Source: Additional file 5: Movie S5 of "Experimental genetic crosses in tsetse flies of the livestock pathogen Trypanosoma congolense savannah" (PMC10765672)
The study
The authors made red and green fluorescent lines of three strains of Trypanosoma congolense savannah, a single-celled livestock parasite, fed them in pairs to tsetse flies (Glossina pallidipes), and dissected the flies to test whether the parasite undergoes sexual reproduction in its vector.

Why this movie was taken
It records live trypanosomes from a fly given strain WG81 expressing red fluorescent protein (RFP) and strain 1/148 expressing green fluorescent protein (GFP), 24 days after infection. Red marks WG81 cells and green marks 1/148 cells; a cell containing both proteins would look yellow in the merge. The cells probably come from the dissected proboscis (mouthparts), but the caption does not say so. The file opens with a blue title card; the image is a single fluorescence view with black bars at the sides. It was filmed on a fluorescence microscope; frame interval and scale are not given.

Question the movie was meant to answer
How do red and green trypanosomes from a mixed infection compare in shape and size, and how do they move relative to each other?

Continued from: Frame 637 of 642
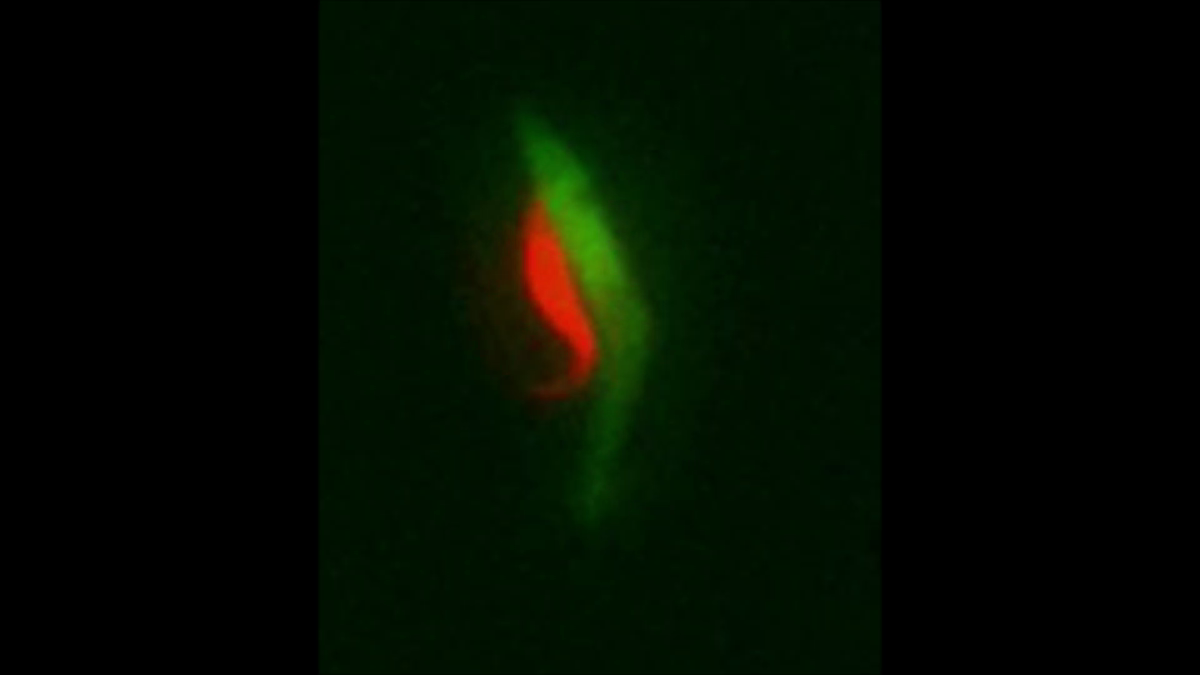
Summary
Two live trypanosomes of different strains stay attached along their bodies while their free ends beat. Each is a microtubule-stiffened cell whose flagellum, driven by dynein, bends its thinner end. After the title card (to frame 89), phase contrast shows the pair already in contact at frame 91, so how they met is unseen. The 1/148 cell's long, tapering extension bends beside a dark clump, with deep S-bends at 223–247 and 301–307. WG81's tapered end comes free from about frame 175, is back on its partner by 259, and crosses it repeatedly, with gaps, until about 577. The bodies drift by only a few percent of 1/148's length; they neither separate nor swim away.

Fluorescence then identifies them: GFP fills the long cell (frame 589), and RFP the short, plump one (from 607). This all but rules out one folded cell or dividing sisters. In the merge (frames 625–637) each reporter still largely keeps to its own cell. Adhesion and a pairing before fusion both remain possible; mating is not shown.

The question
The movie answers partly. In this pair, WG81 is short and plump with a thin, hooked end, its filled body a little over half the length of the slender 1/148 cell (frames 589–637). One pair cannot tell a strain difference from a difference in life-cycle stage, and without a scale there are no absolute sizes. In the authors' Gam2 × 1/148 pair (Additional file 4) the two cells are about equal in size, so unequal size is not a constant feature of such pairs.

Their relative movement is clearer: the bodies stay side by side while the ends bend, WG81's sweeping across 1/148's extension (frames 259–577, 619). Each image is held for six frames, giving 83 distinct phase images and three of each fluorescence view. Crossings can be listed, but beat frequency and coordination cannot be judged. Flagella never visibly wind around each other, and no cell clearly fills with both reporters. Whether the contact is sexual is unanswered.

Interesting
1. The cells lie roughly parallel, tapered ends pointing the same way, joined by their bodies while those ends move freely (frames 169–637). This could be specific adhesion before fusion, or chance sticking; I am confident of the contact, not its meaning. *T. brucei* gametes instead intertwine long flagella, which often draws the bodies together (PMC3928991). Compare how often same-strain and mixed-strain pairs form and how they are oriented, and look for membrane junctions by electron microscopy.

2. Prolonged contact produced no clear reporter exchange (frames 589–637). In the authors' yellow cells (Additional file 1) RFP and GFP rise and fall together across the same cells; here they exclude each other. Large-scale mixing is therefore unlikely, with fairly good confidence. The RFP tint on 1/148's flank is about twice the haze on WG81's free side, so a local trace cannot be excluded. Time-lapse confocal imaging, bleaching one reporter beside the contact, would test for a cytoplasmic connection.

3. The 1/148 extension keeps ending beside a dark clump, with a probable flagellar tip moving beyond it (frames 133, 145, 235, 319, 445, 487, 565). The clump may tether the cell partway along its flagellum, making the pair seem more stable than in open fluid. I am moderately sure. It matters because in *T. brucei* mixtures that included midgut cells, red and green cells found together were associated with debris or dead cells (PMC3928991). Freeing the clump with gentle flow or optical tweezers would show whether the pair swims off together.

